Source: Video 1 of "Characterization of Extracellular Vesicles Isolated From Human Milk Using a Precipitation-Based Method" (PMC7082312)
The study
The authors describe a way to prepare extracellular vesicles (EVs) from a small volume of human milk. Milk is defatted, cleared of debris by centrifugation, passed through a 0.45 µm filter and treated with a precipitation reagent (ExoQuick-TC). They then examine the preparation with several methods.

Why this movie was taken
It is the raw light-scatter view from nanoparticle tracking analysis (Nanosight NS01). The NTA sample came from pooled, pasteurized mature donor milk; the pellet was resuspended in PBS, frozen at −80°C, thawed and diluted 1:75 in PBS. No fluorescent label is described: bright spots on the dark field are light scattered by particles in suspension, and the image does not itself show what each particle is. The sample was infused at 40 µL/min into a microfluidics chamber. Single panel, 640 × 480 pixels. The clip is a representative segment from three 30 s runs; which run is not stated. Real frame interval and scale are not given, and many of the file's 240 frames are repeats.

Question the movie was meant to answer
What light-scattering particles are in the milk EV preparation, how numerous are they, and how do they move and vary in appearance?

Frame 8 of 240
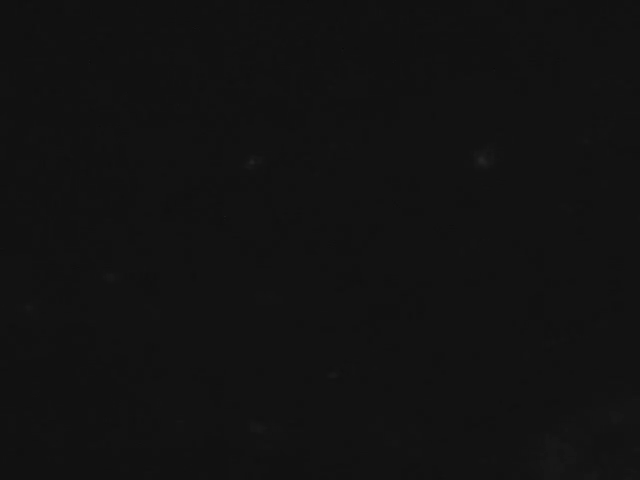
Human milk carries extracellular vesicles, membrane-bound packets released mainly by mammary epithelial cells and also by milk immune cells. Other work shows that they hold proteins and RNAs, including microRNAs, that may reach the infant gut. The particles here have left that living setting: the donor milk was pooled and pasteurized, and the precipitated material was frozen, thawed and diluted 1:75 in PBS. Casein micelles (about 100–600 nm) overlap vesicles in size and are almost always isolated with them (PMC11648521), and fat-globule membrane fragments and protein aggregates may also come down. A spot of scattered light is therefore a candidate vesicle, not an identified one.

In suspension, water molecules jostle each particle, and smaller ones diffuse faster; tracking that jitter, separately from the drift imposed by infusion, gives a hydrodynamic size. Scattering rises steeply with size and also depends on refractive index, so the smallest vesicles may go undetected.

At this moment the illuminated layer holds few detectable particles: about six faint, well-separated spots, two of them brighter than the rest. The brightest has a compact core and a soft halo, which could mean a larger particle, a small aggregate, or one lying slightly out of focus. A broad haze near one edge probably comes from out-of-focus material. In the few frames before this the particles already drift together, and they twinkle: the spot that was brightest at the start drops out of sight within about four frames, while another dims and recovers several-fold. Turning of an irregular particle or a shift in depth could each do this.

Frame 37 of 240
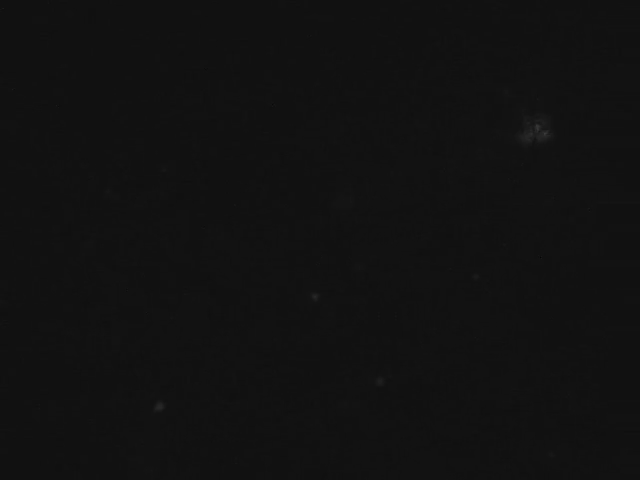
The particles are being carried through the chamber together: those that can be followed all drift the same way, as infusion would produce, though not all at one speed. Diffusion must be read from departures around this shared motion, and it is not clear at this sampling.

A much larger scatterer has entered with the flow, its speckled interior rearranging as it travels, and it advances about a fifth more slowly than two compact spots. It is probably a loose aggregate of vesicles, casein or membrane fragments tumbling in the beam, although interference in laser light from an out-of-focus object could look similar. Because the milk had passed a 0.45 µm filter, an aggregate this large would probably have formed later, during precipitation or freeze-thaw; contamination is also possible.

The brightest particle of the earlier view drifted along and faded to a faint blur, while another briefly showed rings and then dimmed. Both fit particles shifting in depth through the focal layer, so brightness alone is a poor guide to size. Distinct spots remain sparse.

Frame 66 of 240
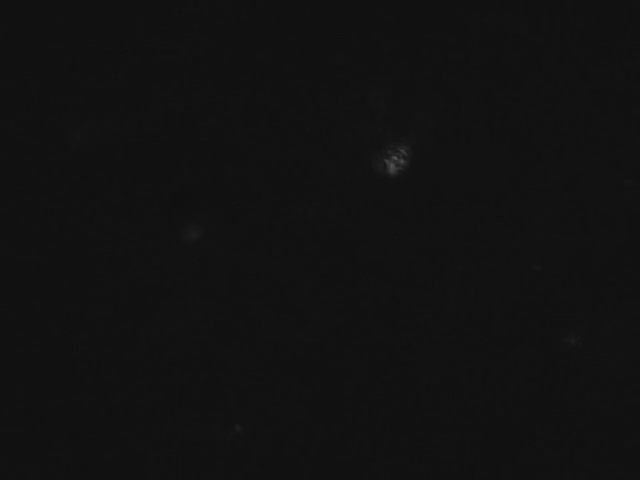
The large scatterer stays together as the flow carries it: its path is nearly straight, its speed about constant, and it sheds no visible fragments. A straight path fits slow diffusion of a big object, whose displacement here is almost all infusion drift. Its speckle pattern still changes from view to view, ending brighter and more compact. A slowly turning aggregate probably explains this, since small rotations alter how laser light scattered from its parts interferes. The bright grains therefore cannot be counted as individual vesicles.

Smaller particles drift in the same direction, some taking slightly longer steps, which could reflect Brownian motion or faster flow at another depth. Their visibility is intermittent rather than simply brief. Of the three clearest spots of the earlier view, two are lost soon afterwards, but the third can be followed through most of the interval, flickering several-fold between successive frames. Such quick returns suit an irregular particle turning as well as movement through the focal layer. Either way, the few visible at any moment do not give the concentration.

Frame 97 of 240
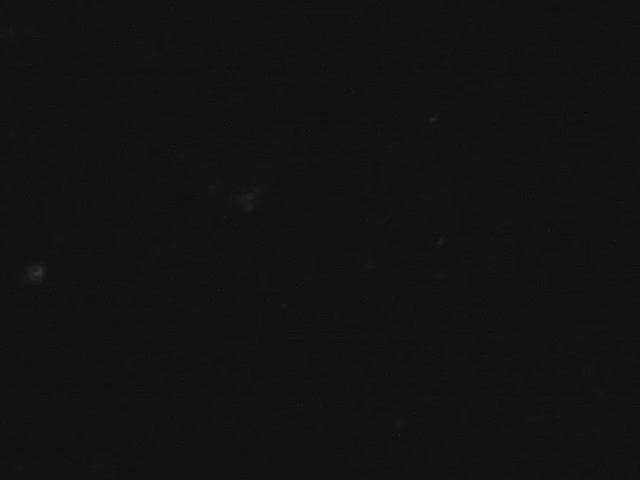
The large scatterer has lost most of its brightness while still drifting at nearly the same speed. The drop is abrupt: its light falls about sevenfold within two or three frames, from a compact speckled mass to a dim, irregular patch. So large an object should diffuse only slowly in depth, so turning to scatter less light toward the camera is probably the larger cause, although leaving the best-lit, best-focused depth could contribute. A fainter patch now travels just ahead at roughly constant spacing; it may be a previously hidden part of a loose aggregate or a neighbouring particle. Partial break-up is possible, but no widening separation shows it.

The blurred particle ahead of it keeps pace along the same flow, dimming and then brightening into a ring around a bright centre. Its opposite change argues against overall dimming of the laser. The ring is most likely diffraction from an out-of-focus scatterer, not a resolved vesicle membrane.

Two small spots are elongated in a similar direction, which suggests motion blur or optics rather than rod-shaped particles.

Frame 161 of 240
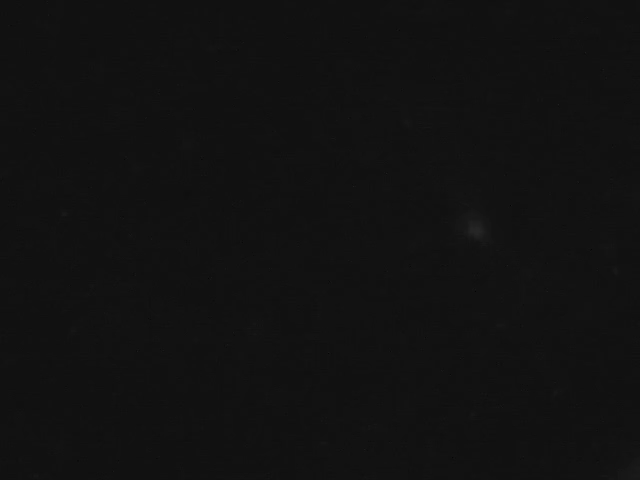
Infusion has carried both earlier objects out of the field. The ringed particle leaves first; the dim aggregate follows, reaching the downstream edge about fifty frames after the last view. On the way it shows a few weak points, almost disappears, then regains a broad speckled outline and brightens before it exits. The patch that ran just ahead fades from view rather than moving away. A coherent aggregate turning, or changing depth, explains this recovery better than break-up.

A small particle meanwhile keeps pace for about sixty frames, flickering from bright to almost invisible and back. Twice it shows two close points that soon become one again, so it may be a turning pair or one irregular scatterer whose light interferes.

The diffuse scatterer now in view was not followed in from upstream: it comes up in mid-field within one frame, from nothing detectable. It has a brighter core within a broad halo and lacks the aggregate's coarse speckle. It is probably an out-of-focus scatterer, perhaps another aggregate of vesicles or milk protein, that has turned or shifted so that more light reaches the camera; its blurred width is not a particle size.

Only a few small, dim spots accompany it. Large scatterers thus pass intermittently through a sparse suspension, so a reliable concentration needs tracks pooled over many frames, a known sampled volume and correction for the 75-fold dilution.

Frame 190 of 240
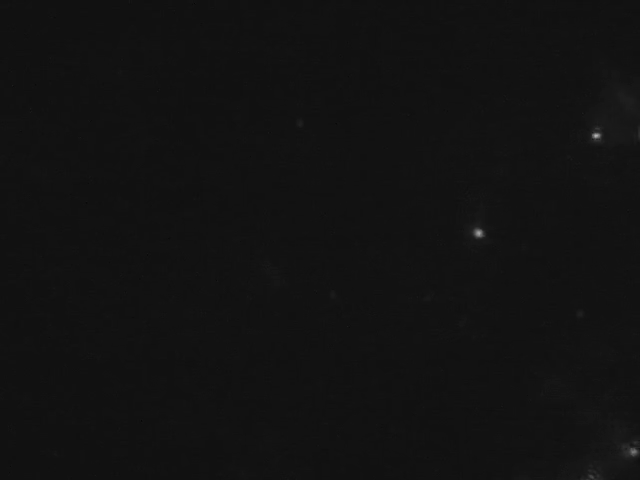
Infusion is bringing a new set of stronger scatterers into the illuminated layer. The bright compact particle now near where the diffuse scatterer sat is not that object refocused: the diffuse one drifted on, flared and faded several times, and ended as a trace, while this particle followed from the upstream edge.

As it travels at nearly constant speed, the newcomer changes from a dim, soft spot to a bright, tight one, but unevenly: it flares, dims by about half and flares again. It is probably moving into better focus or stronger illumination, and turning as well, since growth is unlikely to make a particle look more compact or to reverse. A second bright particle takes steps of almost the same length and direction, so shared flow still dominates and Brownian differences are not resolved here.

At an upstream corner, a bright spot and a fringed patch are entering beside haze. They could be a loose aggregate or several scatterers close together, with interference producing the fringes. None can be identified as vesicles. Their arrival close together, after a stretch holding mainly faint particles, reinforces how uneven this sparse suspension is and how much a short count depends on its timing.

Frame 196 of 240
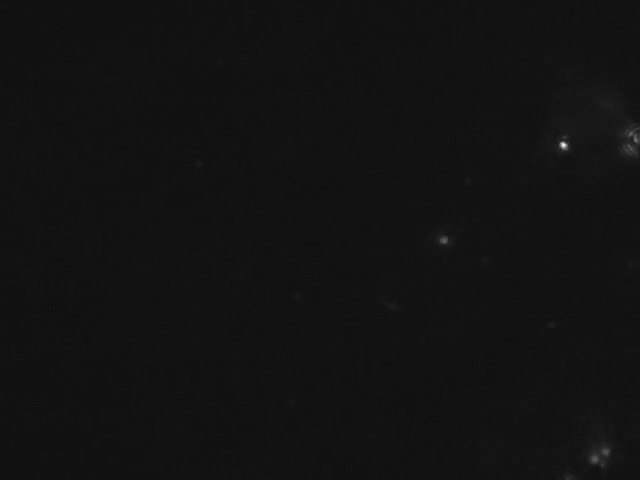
Infusion still carries the stronger scatterers along together, while each one's brightness changes independently. The two bright particles cover almost the same distance in the same direction, but the leading one fades to a blur and then partly recovers, while the one behind becomes tighter and brighter. Opposite trends under the same laser point to particles at different depths, or turning, rather than to changes in their size or composition.

At the upstream corner, what looked like a single bright spot now shows three close lobes that drift as a unit at the shared speed. It is probably a small clump of vesicles, milk protein or membrane fragments, though interference from one irregular scatterer could also split its image. The lobes are therefore not evidence of fragmentation or a count of three vesicles.

Behind the brightening particle, another strong scatterer enters with concentric fringes that become broken and uneven. It is probably well out of focus, and perhaps irregular or more than one object; the rings do not measure its size.

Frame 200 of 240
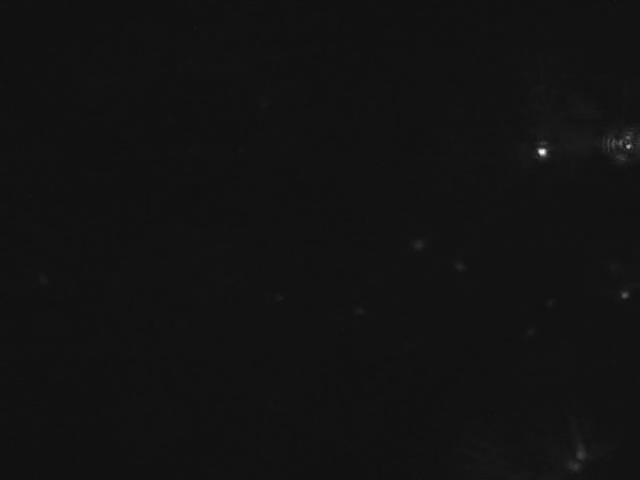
Infusion still sets the common drift, but small differences between particles are now becoming visible. The bright particle and the corner clump move almost equal distances, whereas of two faint particles well ahead of them, one travels clearly farther and the other slightly less. Brownian motion adding to or subtracting from the flow would produce this spread, and smaller particles should show it most. Flow that varies with depth could do the same, so a few steps give no sizes.

The leading particle's recovery was brief: it dims abruptly within one frame and stays diffuse but traceable, having probably turned or moved out of best focus. The corner clump's three lobes give way to two fainter spots with a streak, supporting rotation or interference over three stable parts.

The fringed scatterer drifts further into view, exposing a bright core with lopsided rings, as expected of an out-of-focus, perhaps irregular object. A compact newcomer enters upstream, continuing the supply of unidentified scatterers.

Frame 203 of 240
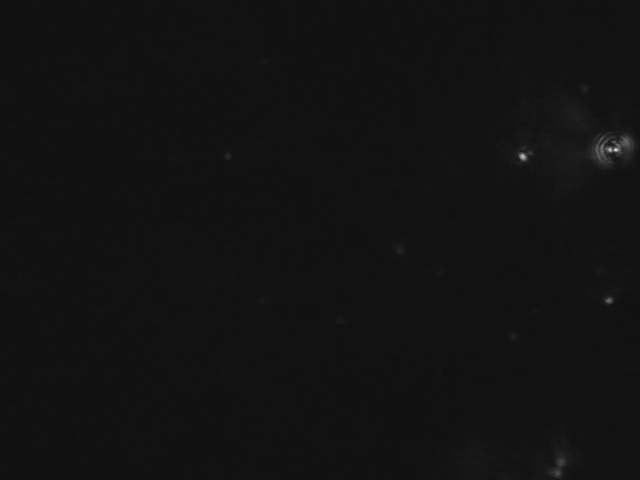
Infusion continues to supply the common drift, while particles also drop in and out of the detectable layer. A small particle in the downstream half strengthens from barely visible to distinct without having crossed from the upstream edge. Another faint one fades and returns along its expected path. Both probably moved in depth, although flickering scatter could contribute.

Most particles advance by similar amounts, but two faint downstream ones differ more in their sideways displacement. Brownian motion would do this more readily than a simple difference in flow speed, though their dim centres are hard to locate.

The fringed scatterer, now fully inside the field, shows two close bright points within fuller but lopsided rings. It may be a pair or an irregular aggregate, or one object split by interference. The bright particle ahead holds its intensity, then dims as a side lobe appears, consistent with turning or defocus. The corner clump briefly regains three lobes, then shows two main spots, further evidence against fragmentation.

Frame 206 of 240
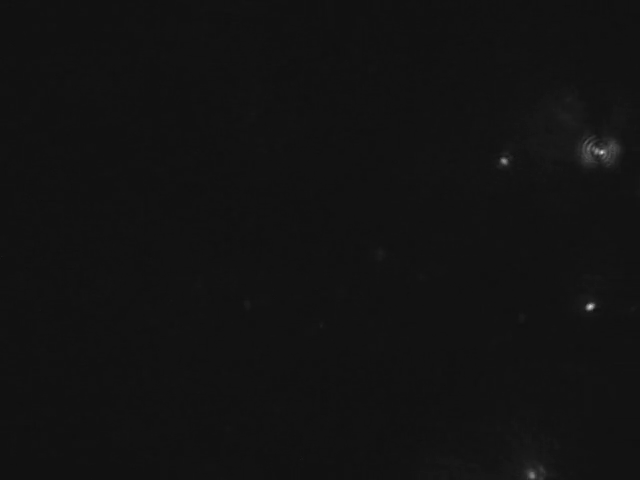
Infusion still carries everything the same way, but not all at one speed. The fringed scatterer covers only about two-thirds of the distance of the bright particle ahead of it and of the compact newcomer, falling behind at each step so that the gap ahead widens. Brownian motion would rarely slow such an apparently large object so steadily; it more likely lies at a depth where flow is slower, which would also fit its defocused rings. This strengthens the depth-dependent flow explanation raised earlier and shows why speed relative to one shared drift cannot be read directly as size.

The fringed scatterer's paired points become oblique and uneven, consistent with slow turning or changing interference. The newcomer brightens while the particle ahead weakens, again opposite trends.

The small downstream particle that had just become distinct vanishes within one step, and several other faint particles fade. Such short appearances, probably movement in depth or scatter near the detection limit, give too few steps for reliable sizing.

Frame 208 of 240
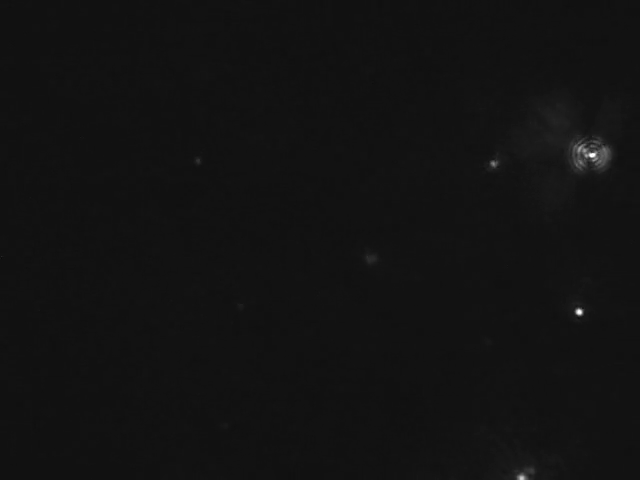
Infusion carries the same particles onward. The fringed scatterer loses little ground to the bright particle ahead over these two steps, covering nearly nine-tenths of its distance, but it still covers only about three-quarters as much as the newcomer. Since its changing pattern makes its centre hard to locate, so short a stretch neither confirms nor overturns the slow flow inferred earlier.

The fringed scatterer's paired points give way to one dominant core within brighter, more complete rings. An aggregate has probably turned or shifted in depth, changing how its scattered light interferes; two particles merging is not needed to explain this. The faint haze around it spreads wider as it brightens, so much of it may be stray scatter rather than shed material.

The newcomer tightens to a round spot, arguing against a fixed elongated shape, while the particle ahead dims and looks irregular. Far downstream, a small particle appears within one step, probably entering the detectable layer from another depth or turning to scatter more light.

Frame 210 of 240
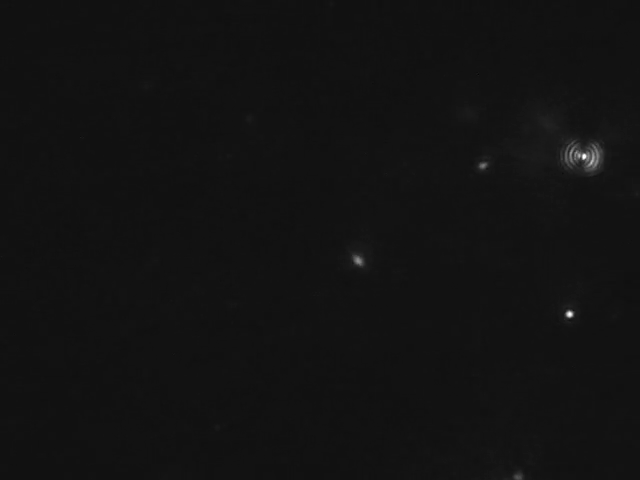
Infusion keeps the shared drift going, and the particle farthest ahead of the bright group brightens from a faint blur into a compact, slightly oblique spot. It was never lost: it can be followed without a break through its dim stretch, so it is the same leading particle. A return in depth or a turn toward stronger scatter could explain the recovery, and its earlier irregular blur makes its slightly longer travel hard to interpret.

The fringed scatterer again advances less than the bright particle ahead, covering about 60–75% of its distance. A second point reappears beside its core, while its rings sharpen into opposed arcs with gaps between. This favours two or more parts of an aggregate, or interference within one irregular object, over merging. The surrounding haze fades while the core stays bright.

The corner clump is crossing the field boundary, so its apparent dimming is largely exit. Its remaining spot was probably the trailing lobe. The small far-downstream particle disappears, another short track.

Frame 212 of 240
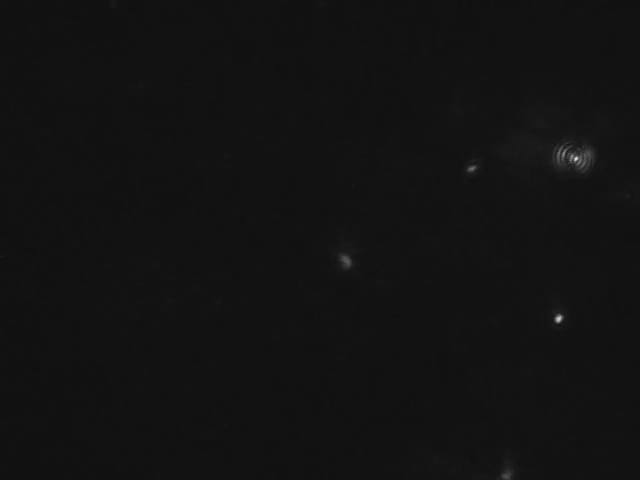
Infusion still sets the shared drift, and the fringed scatterer's lag continues. It covers about three-quarters of the distance of the bright particle ahead and the newcomer, and its core and ring outline both fall short, so the lag is unlikely to come only from misplacing its centre. This adds to the case for slower flow at its depth, although a few steps cannot exclude random displacement.

Its rings close up around two points, then reopen into weaker arcs whose gaps have tilted. That probably means an asymmetric scatterer, perhaps an aggregate, is turning, since interference from separate parts would rotate with them.

The leading particle stays compact for one step, then dims into a curved blur. The newcomer holds its round form before becoming oblique and weaker. The corner clump slides along the boundary rather than leaving, and a faint inward extension appears, so exit alone does not explain its appearance, nor is a single trailing lobe certain. Faint downstream particles disappear, again too briefly seen for sizing.

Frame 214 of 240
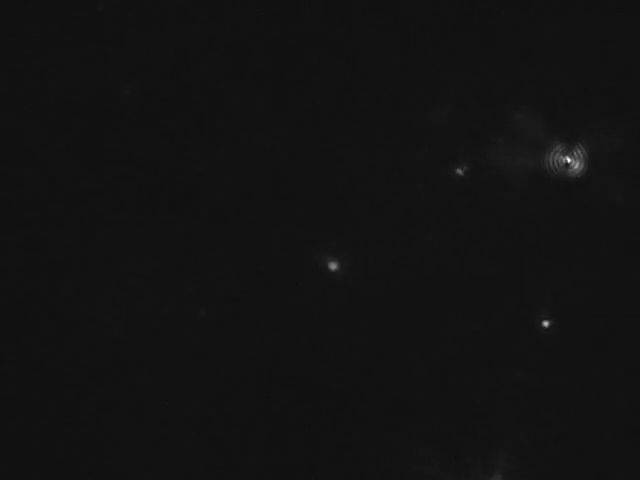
Infusion still sets the common drift, and the fringed scatterer lags more clearly: its core and ring outline each cover only about 55–65% of the distance travelled by the particle ahead and the newcomer, which advance almost equally. Repeated lag favours slower flow at its depth over a chance Brownian excursion, although depth is not measured here.

Its rings first look fuller around the core, then open toward one side while a dark notch forms beside the core. An asymmetric scatterer, perhaps an aggregate, is probably turning, or interference is changing as it moves in depth.

The leading particle tightens within one step from a curved blur to a round spot and then softens slightly, so the curve was not its fixed shape. The particle ahead does the reverse, becoming compact and then dimming with a faint side lobe; that does not show fragmentation. The corner clump fades further along the boundary, where exit and changing scatter cannot be separated.

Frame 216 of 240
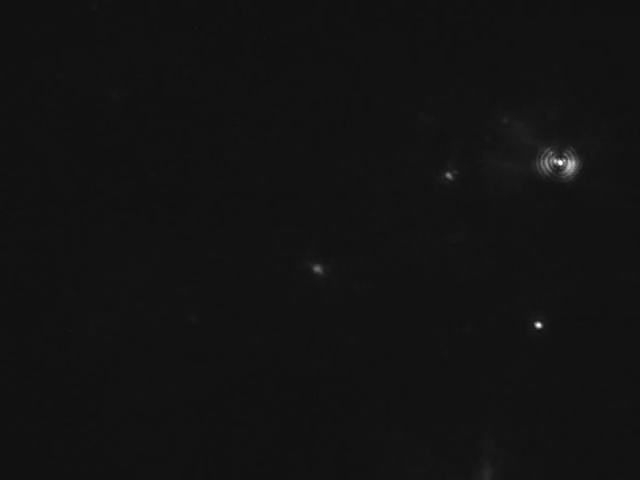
Infusion remains the common carrier, and the newcomer is now the one that departs from it. It had kept pace with the particle ahead but advances only about two-thirds as far, matching the fringed scatterer for this short stretch. A random Brownian displacement or an error in locating its changing outline could do this. The fringed scatterer's own first step is short and its second longer, yet it still trails the particle ahead, as it has throughout since it fully entered, so slower flow at its depth remains the better explanation for its lag. The leading particle goes farthest, though its changing blur makes its centre uncertain.

The fringed scatterer's dark notch gives way to a single core in fuller rings, then to side-by-side points, consistent with an irregular aggregate turning or changing depth. The newcomer becomes tight and bright while the leading particle dims and turns oblique, so their scatter still varies independently.

A faint point appears at the edge of the fringed scatterer's haze. It may be a small particle becoming detectable; no track shows it being shed.

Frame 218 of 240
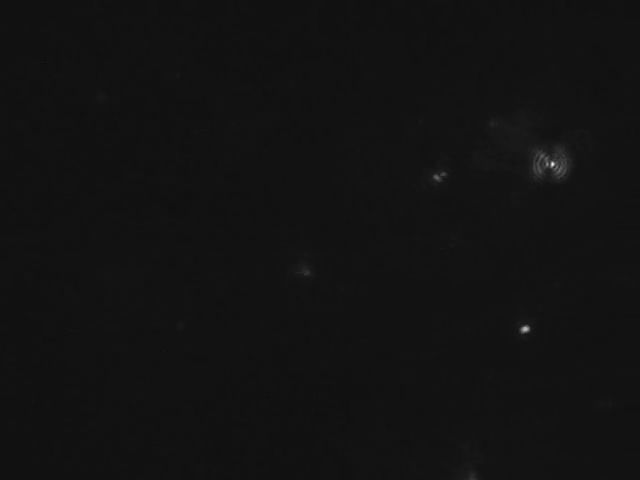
Infusion still carries all the particles the same way, and their ranking shifts again: the newcomer, which had slowed to match the fringed scatterer, now travels farthest of the bright group, mostly in its second step. Such uneven steps suit Brownian displacement on top of flow, although its change from round to oblique makes its centre less certain. The fringed scatterer still covers the least ground, so slower flow at its depth remains possible.

The fringed scatterer's rings weaken and open into opposed arcs on either side of two points. Arcs like these have come and gone before, so an irregular aggregate turning or shifting in depth is likelier than breakage. The particle ahead tightens to one spot, then shows two oblique lobes, while the leading particle fades to a faint, irregular blur.

The faint point by the fringed scatterer's haze persists and drifts slightly farther than that scatterer. This favours a separate small particle over a fixed part of the aggregate, but does not reveal its origin.

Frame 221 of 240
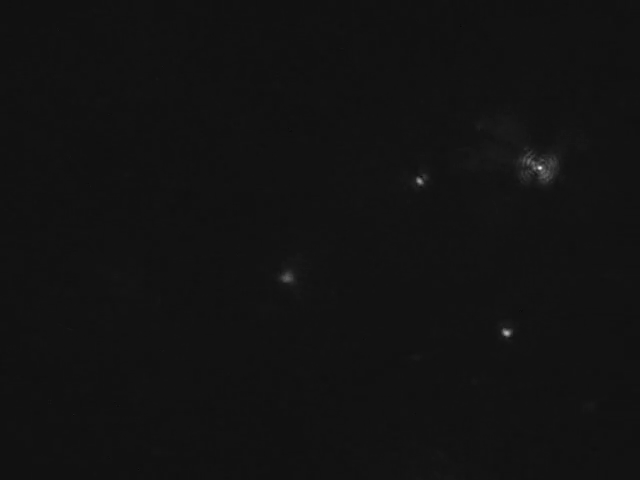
Infusion still carries the group together, but the fringed scatterer trails again, covering about two-thirds of the distance of the newcomer, leading particle and particle ahead. Those three now advance almost equally, while the fringed scatterer falls short at every step. Random Brownian steps should tend to average out, so this recurring lag favours slower flow at its depth, though depth remains unmeasured.

Its opposed arcs tilt and fill into uneven rings as its paired points give way to one dominant core, consistent with an asymmetric aggregate turning or changing depth. The particle ahead goes from two lobes to one compact spot, then regains a faint side lobe, so its earlier lobes did not mark a break-up. The leading particle recovers from its faint blur but stays soft.

The faint point by the haze weakens while drifting along. The remnant at the boundary, probably the corner clump, disappears, most likely by leaving the field.

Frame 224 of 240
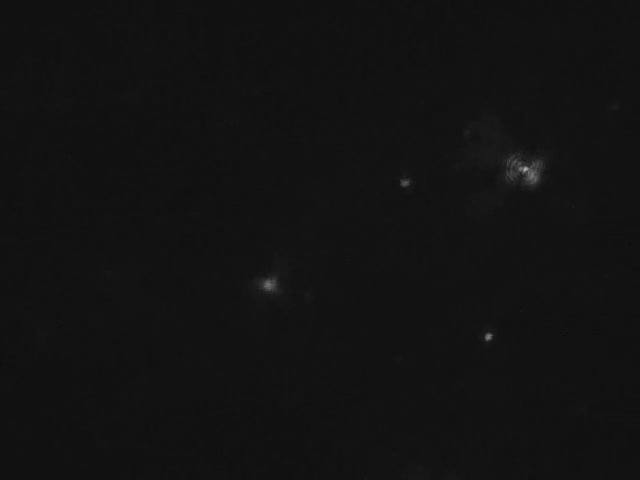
Infusion still carries the group together, but the fringed scatterer no longer lags everyone. The particle ahead now advances about as little, roughly three-quarters as far as the newcomer. Part of that slowdown may be only apparent: the brighter of the particle's two lobes switches sides, both then show as faint separate points, and they close into one dim spot. Rejoining argues against break-up and favours a turning pair or interference within one scatterer. Slower flow at the fringed scatterer's depth remains possible, but it is not the only source of lag.

The leading particle travels farthest, with the most sideways displacement, as it brightens and briefly shows a side lobe. Brownian motion could contribute, although its blur makes its centre uncertain.

The fringed scatterer keeps its rings, then its core dulls as light smears toward its upstream side, consistent with turning or changing depth. The faint point by its haze persists and shifts more sideways than the fringed scatterer, further favouring a separate particle.

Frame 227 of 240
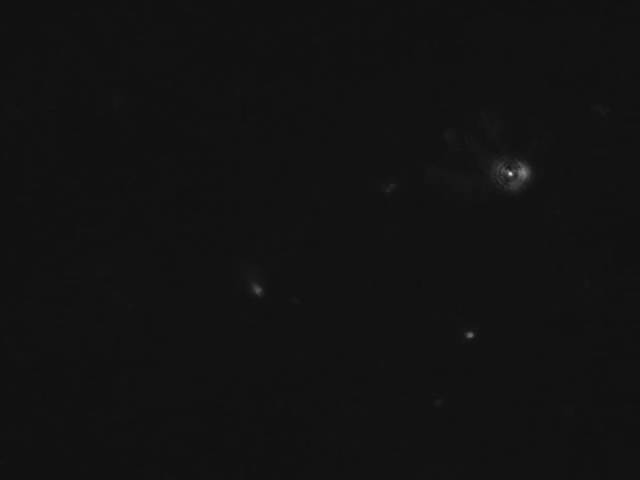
Infusion still supplies the drift, but the newcomer now shows a departure that looks Brownian. After its first step it shifts sideways against the slight sideways drift of the other bright particles while still travelling farthest along the flow. A difference in flow speed alone would not readily reverse sideways motion, although its changing outline leaves some centring error. The leading particle, fastest in the last interval, now advances about as little as the fringed scatterer. Lag in one interval therefore does not reliably indicate slow flow at that depth.

The leading particle tightens into a bright spot for one step, then dims, while the particle ahead fades into two faint points, probably through turning or defocus. Light beside the fringed scatterer's core bulges on its upstream side, then settles into rings around one sharp core, consistent with an irregular aggregate changing orientation or depth rather than shedding material.

The faint point by its haze spreads into a dim ring and pulls farther ahead, strengthening the case for a separate particle moving out of focus.

